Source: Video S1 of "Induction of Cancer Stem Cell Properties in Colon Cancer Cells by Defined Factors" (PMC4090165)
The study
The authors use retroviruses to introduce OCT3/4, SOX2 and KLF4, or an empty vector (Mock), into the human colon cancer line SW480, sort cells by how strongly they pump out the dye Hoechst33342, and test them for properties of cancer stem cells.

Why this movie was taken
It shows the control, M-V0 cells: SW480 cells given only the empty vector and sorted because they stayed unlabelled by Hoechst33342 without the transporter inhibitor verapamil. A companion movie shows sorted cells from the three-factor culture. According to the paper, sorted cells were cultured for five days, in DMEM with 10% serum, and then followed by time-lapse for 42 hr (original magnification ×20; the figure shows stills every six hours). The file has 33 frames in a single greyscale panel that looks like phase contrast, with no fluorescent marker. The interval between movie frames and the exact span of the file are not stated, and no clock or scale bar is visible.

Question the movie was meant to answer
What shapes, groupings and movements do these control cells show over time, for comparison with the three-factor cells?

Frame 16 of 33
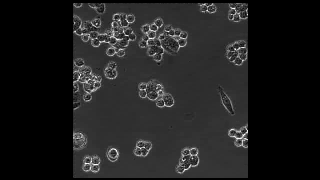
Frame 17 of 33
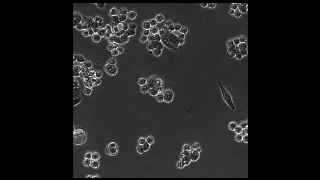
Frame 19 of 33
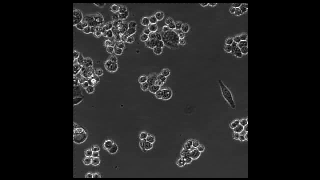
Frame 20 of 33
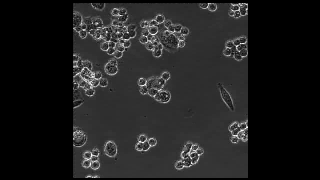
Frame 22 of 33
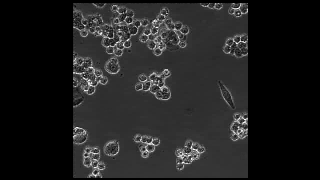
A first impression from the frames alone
Apparent abortive division followed by a lasting change from round to large, two-pointed cell. Seen: after staying flat and single for about 15 frames, the cell rounds inside a faint rim (16-17), tightens into a bright body with a dark bar (18) and shows two touching bodies (19). It regains one outline (20), then enlarges and becomes a two-pointed lemon (about 24-33) with no visible separation. Known: furrow regression or mitotic slippage makes tetraploid cells that may arrest and spread. Inference: failed division may have changed both its ploidy and its shape, a route to an elongated cell without added factors. Two tightly apposed daughters remain possible, since borders here often vanish and return.

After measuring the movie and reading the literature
One cancer cell may have failed to divide
In a control culture of colon cancer cells, one isolated cell rounded up, briefly looked like two, showed one outline again in the next frame and then spread into a large lemon shape; a failed division is the likeliest single reading but was not tested, and two other cells became pointed with no failed division visible.

The deciding test, nuclei and membranes through the event, cannot be run on this unmarked 320x180 file. What follows is one event in one cell.

That cell, near the lower-left corner, behaves as the first reader described. It starts round, spreads by frame 3 and stays a single disc to frame 15 (158-218 px). At 16-17 it becomes a bright body inside a rim, at 18 a compact body with a dark bar (125 px), and at 19 two touching bodies with a border between them. One frame later the border is gone: a ridge of 97 becomes an interior of at most 62. The single outline lasts through the remaining 14 frames while the cell grows to 329 px and becomes lemon-shaped. Drift and compression do not explain it: stage jumps are field-wide and recur, and the paper's 30 hr still shows the same rim and compartments. Matching stills by eye suggests about 3 hr per frame to frame 8 and 1 hr afterwards, so the event takes three to four hours (inferred).

A failed division is the likeliest single reading, at about 45%. In Video S2 one division shows as round cell, pair, then two separate cells. Several results count against certainty. Both multi-cell groups followed here lose inner borders for hours. The two bodies at frame 19 are unequal and their ridge is weaker than the one ordinary doublet profiled (97 against 192). The rounded size at frame 18 equals that at frame 1, so no prior doubling is shown, and this same cell rounded and spread at frames 1-3 without a pair. Nuclei could not be counted in the published stills. Two apposed daughters or retraction without mitosis remain possible.

The claimed consequence is not supported. Of three cells followed as they became pointed, two did so with no failed division in view, although sparse early frames and crowding could hide one. The paper calls control cells round and spindle-shaped, and SW480 is known to contain spindle-like subpopulations. Change in DNA content is untested.

Fig 5B prints this cell without comment and misses the two-body moment. No repeat was seen in the 1 other movie, viewed but not tracked. The nearest opened paper, PMC5412395, reports furrow regression under v-Src, with binucleate cells in a colon line. What is left here is a probable, unmarked example in an empty-vector control: a reminder to check such controls with nuclear and membrane markers at finer sampling.

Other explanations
1. Completed division, two tightly pressed daughters under one outline: about 28%. For: 2 of 2 followed groups smooth towards one outline (group at x 98-128, y 54-90, f13-24; pair in the central cluster, f16-21, lobed again by f22-24). Against: no border returns in the target in 14 frames, even when spread.
2. Transient retraction or blebbing without mitosis, then re-spreading: about 18%. For: unequal f19 bodies, rim and compartments at f16-17, 3-4 frames of rounding, and the f1-3 rounding and spreading without a pair. Against: compact bar stage, distinct border.
3. Mitotic slippage without a furrow: about 5%. Against: the f19 pair.
4. Cell-in-cell state (crescent rim f16-17) with escape or re-merging: about 3%. For: a large left-edge cell shows nested outlines. Against: f18 body is single-cell sized.
5. Drift, splice or compression: about 1%.

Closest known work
Nearest opened: PMC5412395 (passages), a review: time-lapse shows cleavage furrow regression on v-Src expression, with binucleate cells accumulating in HCT116 colon cells. Same: failed separation, including in a colon cancer line. Differs: induced oncogene and nuclei scored; no two-pointed shape afterwards in the passages read. What is left as new here: only a probable, unmarked single example in an empty-vector SW480 control.
PMC5349991 (passages): citron kinase depletion causes failed cytokinesis in colorectal lines; induced.
PMC11379671 (passages): SW480 contains spindle-like, cobblestone and sphere subpopulations; accounts for pointed cells without failed division.
Abstract only, not opened: PMC6721694 (heated cells become polyploid by slippage, failed cytokinesis or fusion), PMC9957731 (giant cells, nuclear division without cytokinesis), PMC5505699 (mitosis-driven entosis).

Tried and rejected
Two segmentations failed because filling took in the black border, and one merged the target with neighbours; only a check is used. Frame blending as the cause of the f16-17 rim: rejected, the published still shows it. Two hidden cells throughout f3-f15: disfavoured by f18 size. Counting nuclei in the 36 and 42 hr stills: inconclusive. Rate of failed division: not measured, as divisions were not counted. Further searches gave PMC11379671 as the only SW480 shape lead.

